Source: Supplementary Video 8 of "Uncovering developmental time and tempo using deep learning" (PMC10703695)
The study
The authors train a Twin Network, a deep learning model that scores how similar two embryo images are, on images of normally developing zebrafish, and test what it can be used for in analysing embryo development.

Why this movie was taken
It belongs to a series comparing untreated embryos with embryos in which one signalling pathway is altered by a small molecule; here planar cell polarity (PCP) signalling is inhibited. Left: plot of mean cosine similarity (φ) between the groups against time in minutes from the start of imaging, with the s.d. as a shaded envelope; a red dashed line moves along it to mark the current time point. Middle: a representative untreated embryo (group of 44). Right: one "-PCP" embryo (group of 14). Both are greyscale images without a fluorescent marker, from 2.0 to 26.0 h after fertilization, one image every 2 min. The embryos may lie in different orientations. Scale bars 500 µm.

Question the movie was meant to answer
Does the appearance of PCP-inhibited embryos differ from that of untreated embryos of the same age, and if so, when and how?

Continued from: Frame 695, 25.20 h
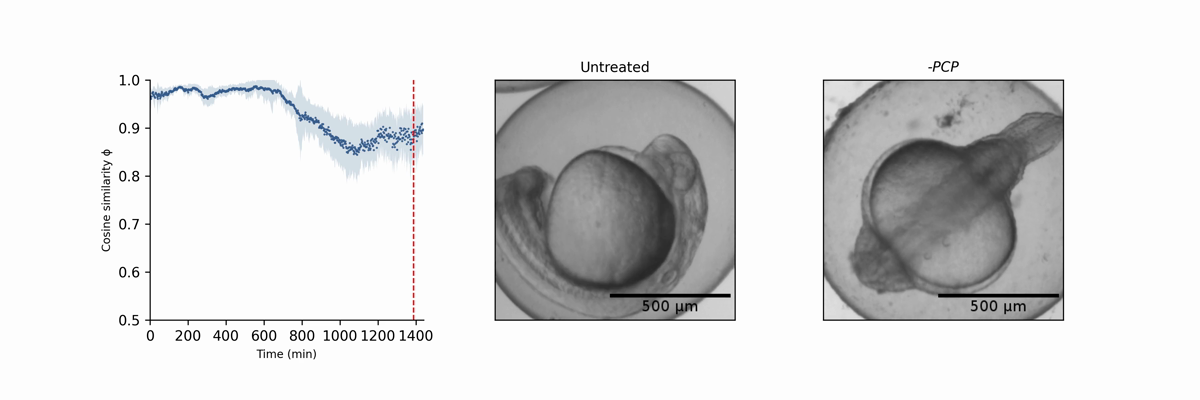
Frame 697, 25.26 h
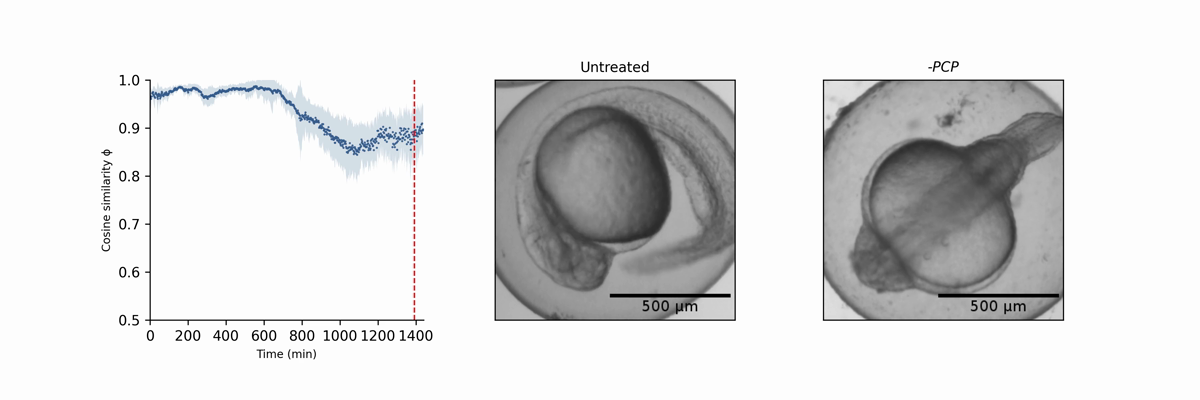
The untreated embryo makes one more fast turn and then rests. Within about two minutes of 25.20 h its head is carried a little over a third of a turn around the yolk, with head-to-tail handedness unchanged, and it then holds that pose to 25.26 h. The eye is less distinct than before, so the body has probably also rolled slightly.

The tail has opened out of its earlier fold. The trunk now arcs over the yolk with the slender yolk extension beneath it, and only the tail end turns back toward the head. In other zebrafish work a single coil is over within seconds, so a bend held across frames is more likely a resting posture imposed by the chorion than a sustained contraction. This supports the earlier suggestion of confinement.

The -PCP embryo does not visibly move or change its short, broad axis. Similarity stays near 0.88 to 0.89, with no new group divergence.

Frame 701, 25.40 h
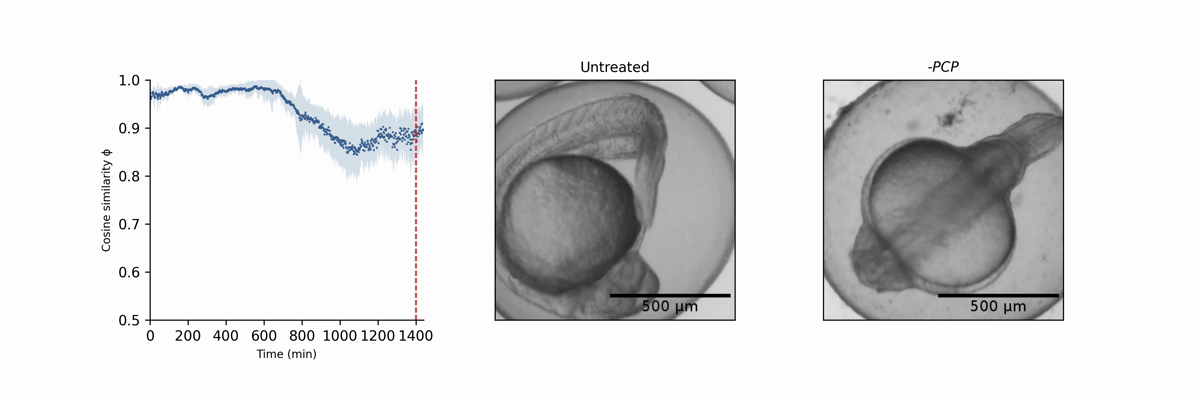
The untreated embryo begins another bout of trunk activity, first bending the tail and then turning the body. By 25.33 h the head has barely moved around the yolk, but the tail has swung out of its long arc and appears as a short, dark, blurred stub beside the yolk, probably because it points along the viewing axis. The eye becomes distinct again, so the body has rolled back toward a lateral view. By 25.36 h the head has advanced roughly a sixth of a turn around the yolk, while the tail folds sharply back toward the head. The chorion shifts too, so not all the displacement is the embryo's own.

The pose then holds to 25.40 h, again fitting a bend held by confinement. Chevron somites stand out along the trunk, with the yolk extension beneath; one-sided contraction of these muscle blocks probably drives the bending.

The -PCP embryo stays still on its short, broad axis. Similarity remains near 0.89.

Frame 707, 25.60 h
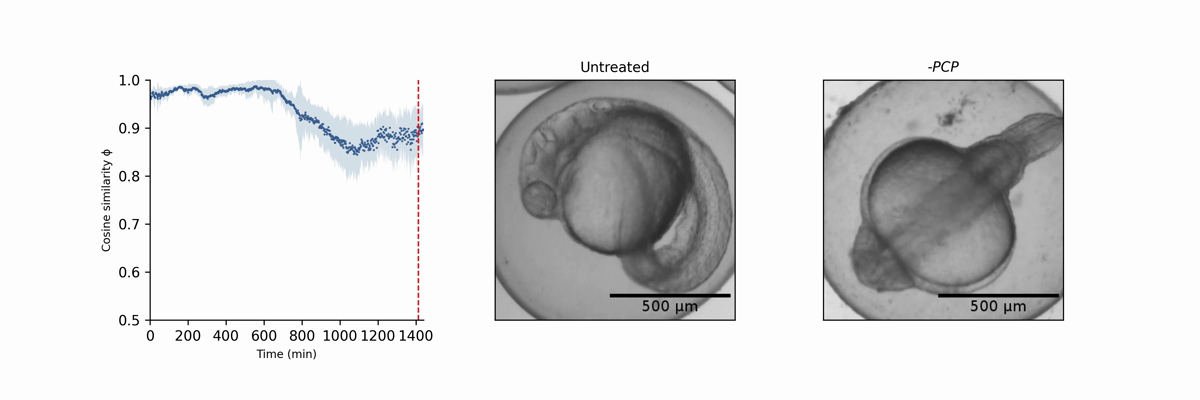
The untreated embryo keeps up its bout of trunk activity, and its body apparently spins in one direction by more than half a turn. The head moves only slightly around the yolk by 25.47 h, nearly a quarter turn more within the next two minutes, and about a third of a turn further by 25.60 h. Head-to-tail handedness is unchanged, so this is mainly in-plane rotation, though two-minute sampling cannot exclude reversals. By 25.47 h the sharp tail fold has opened and the tail extends toward the head; by 25.60 h it curls beneath the yolk, where faint lines suggest it lies across the yolk surface. One-sided somite contraction, with the tail pushing against the chorion, probably supplies the turning force.

The final lateral view again shows the round eye, brain folds and otic vesicle in order, so these turns alter posture, not anatomy.

The -PCP embryo shows no turn or bend, and its broad, short axis persists. Group similarity stays near 0.89.

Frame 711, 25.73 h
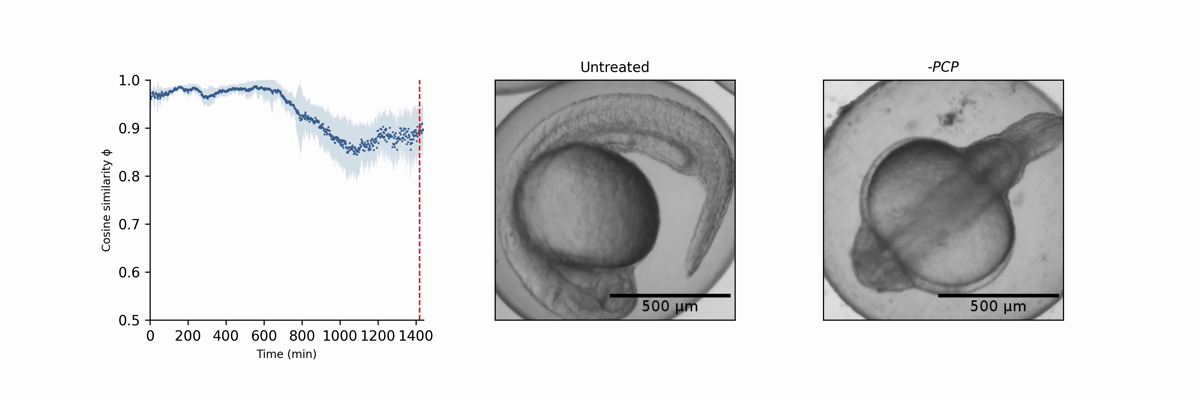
The untreated embryo goes on turning in the chorion and then relaxes its tail. Its head is carried about an eighth of a turn around the yolk within two minutes, and about as far again, in the same direction, by 25.73 h. Head-to-tail handedness is unchanged, so the in-plane rotation continues, probably driven by one-sided somite contraction. The eye fades at 25.63 h and is distinct again by 25.73 h, so the body probably also rolls briefly.

At 25.63 h the tail is folded sharply just behind the yolk extension and runs below the yolk toward the head. The lines crossing the yolk at 25.60 h are gone, which supports their being the tail. By 25.73 h the tail hangs free and nearly straight. This side view shows chevron somites above a slender yolk extension, whose blunt end normally lies near the future vent.

The -PCP embryo still does not move, and its broad, short axis persists. Similarity stays near 0.89.

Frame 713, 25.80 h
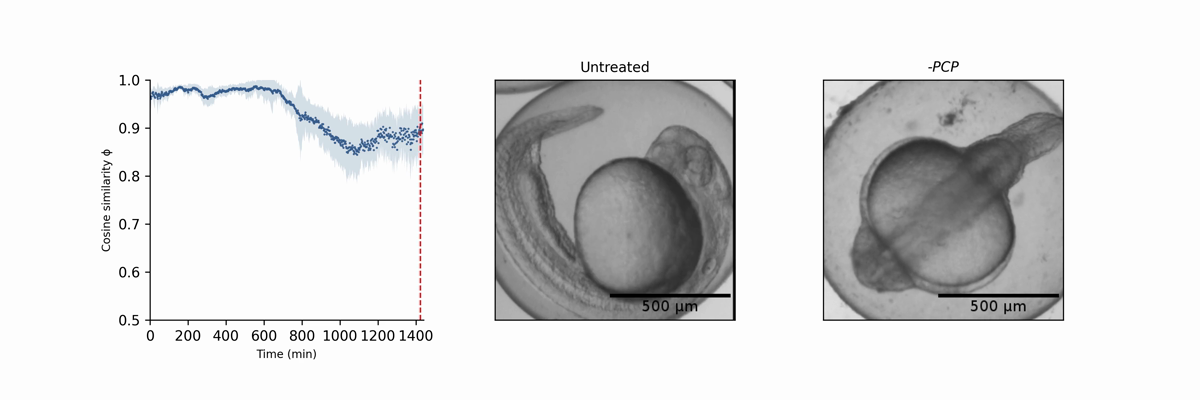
The untreated embryo makes another fast turn and then rests. Within about two minutes its head goes from one side of the yolk to nearly the opposite side, over a third of a turn by the shorter route, and holds there to 25.80 h. Head-to-tail handedness is unchanged, so the body again spins mainly in plane, probably driven by one-sided somite contraction. The chorion shifts too, so part of the displacement is not the embryo's own.

The tail, which hung free and nearly straight, now angles back toward the head from just behind the yolk extension. As before, a bend that persists after the turn is more likely a posture held by the chorion than a sustained contraction. The eye with its lens and the otic vesicle, with a dark speck that is probably an otolith, are clear; a fainter rounded outline beside the eye could be the other eye, implying a slight roll.

The -PCP embryo remains still on its short, broad axis, and group similarity stays near 0.89.

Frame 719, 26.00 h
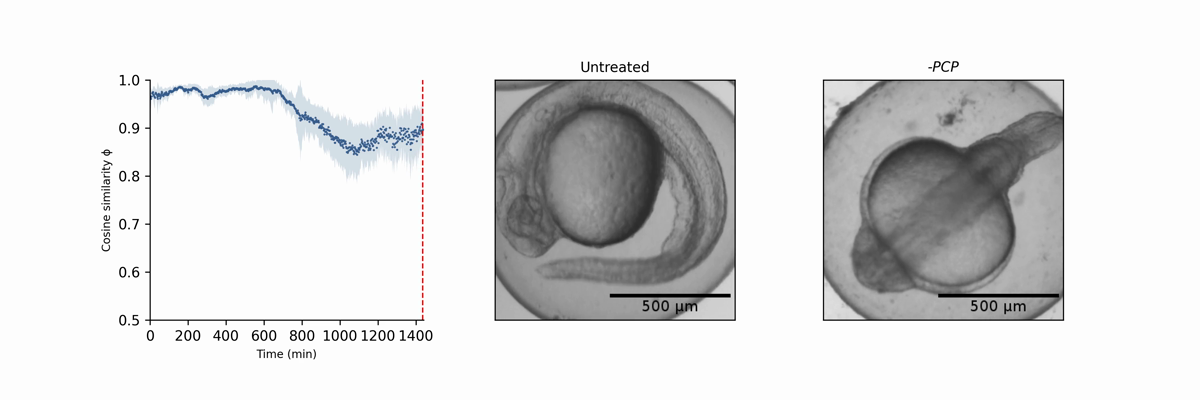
The untreated embryo finishes the movie still coiling: trunk muscle probably drives two roughly half-turns and then a return. The head is carried to the opposite side of the yolk by 25.87 h, back across with a roll by 25.90 h, and by 26.00 h to nearly its 25.87 h pose. Head-to-tail handedness is unchanged. The same tail bend, just behind the yolk extension, recurs in that pose, supporting a resting posture set by the chorion.

At 25.90 h the head is seen obliquely and the trunk runs across the yolk. The tail shows a pale rim, probably the median fin fold, around serial somites.

The -PCP embryo ends almost motionless on a broad, short axis. About 1.0 mm of it is visible from head to image edge, measured straight, against a midline of about 2.3 mm traced along the untreated body; curvature over the yolk and a cut-off tail tip make the first figure a minimum, but probably do not close the gap. Similarity finishes near 0.89, only partly recovered from 0.85. The groups therefore part at about 13 h, during axis elongation, consistent with impaired convergence and extension, though delay or toxicity may contribute and the untreated embryos' posture probably affects the late score.

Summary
Zebrafish embryos cleave on maternal supplies, spread a blastoderm over the yolk, then narrow and lengthen it into a body axis. PCP signalling is known to orient the cell elongation and intercalation behind this last step. Both embryos cleave at 2 h, are in early epiboly by 5 h and spread over the yolk by about 8 h. From about 10.5 h the untreated embryo raises both ends of its axis, tail bud and head; faint somite furrows appear by about 12 h, clear somites by 12.5 to 12.7 h and a free tail by 18.2 h. From 20.4 h it swings repeatedly around the yolk, probably through trunk muscle contraction, while the eye, brain folds, otic vesicle and yolk extension become visible.

The -PCP embryo stays nearly round at 12 h and piles tissue at a notch. A roll near 16.5 h carries this tissue to one side, where after about 18 h it grows out as a tail on a short, broad axis. Group similarity holds near 0.98 until about 13 h, falls to 0.85 near 20 h and ends near 0.89.

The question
Yes, appearance differs, though the movie only partly answers how. The groups stay similar through cleavage and epiboly, apart from small dips, then part from about 13 h, during axis elongation. The curve over 44 and 14 embryos shows when clearly. How rests on one pair: the 12.16 h frame contrasts an elongating axis with a nearly spherical embryo, but orientation could contribute. The 24.46, 25.26 and 26.00 h frames show a long trunk and tail, about 2.3 mm along the midline, against a short, broad axis of which about 1.0 mm, measured straight, is in view; the tail tip is cut off. This fits impaired convergence and extension, which in other work gives a short, broad axis (PMC3198796), but cell movements are not resolved, and delay or toxicity remains possible. Late scores probably also include posture differences.

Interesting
1. The -PCP embryo shows no coiling from 22 to 26 h, only small tail shifts such as one of about 20 µm near 24.3 h, while its partner turns repeatedly. Spinal circuits or muscle could be impaired, or the short, confined body may simply not turn. The misshapen Wnt-inhibited embryo in a sister movie shows no turns in sampled views from 22 to 26 h either, so the stillness may not be specific to PCP. Its cause is uncertain. Fast imaging, touch tests and motor axon and muscle staining would help.

2. The -PCP tail grows out late, from the tissue that had piled up at the notch, and gains a probable fin fold, although the axis stays short and the yolk forms only a short, wide cone beneath it. Tail bud outgrowth may depend less on PCP than trunk extension does. I am moderately sure of the growth, less so of the mechanism. Lineage tracing, or adding the inhibitor only after gastrulation, would test it.

3. The -PCP embryo's edge turns ragged after 14 h, at the piled-up tissue, possibly because cells are shed. This could be toxicity or mechanical failure of compacted tissue. Confidence is low. Cell-death staining, a dose series and comparison with *vangl2* mutants would separate these.

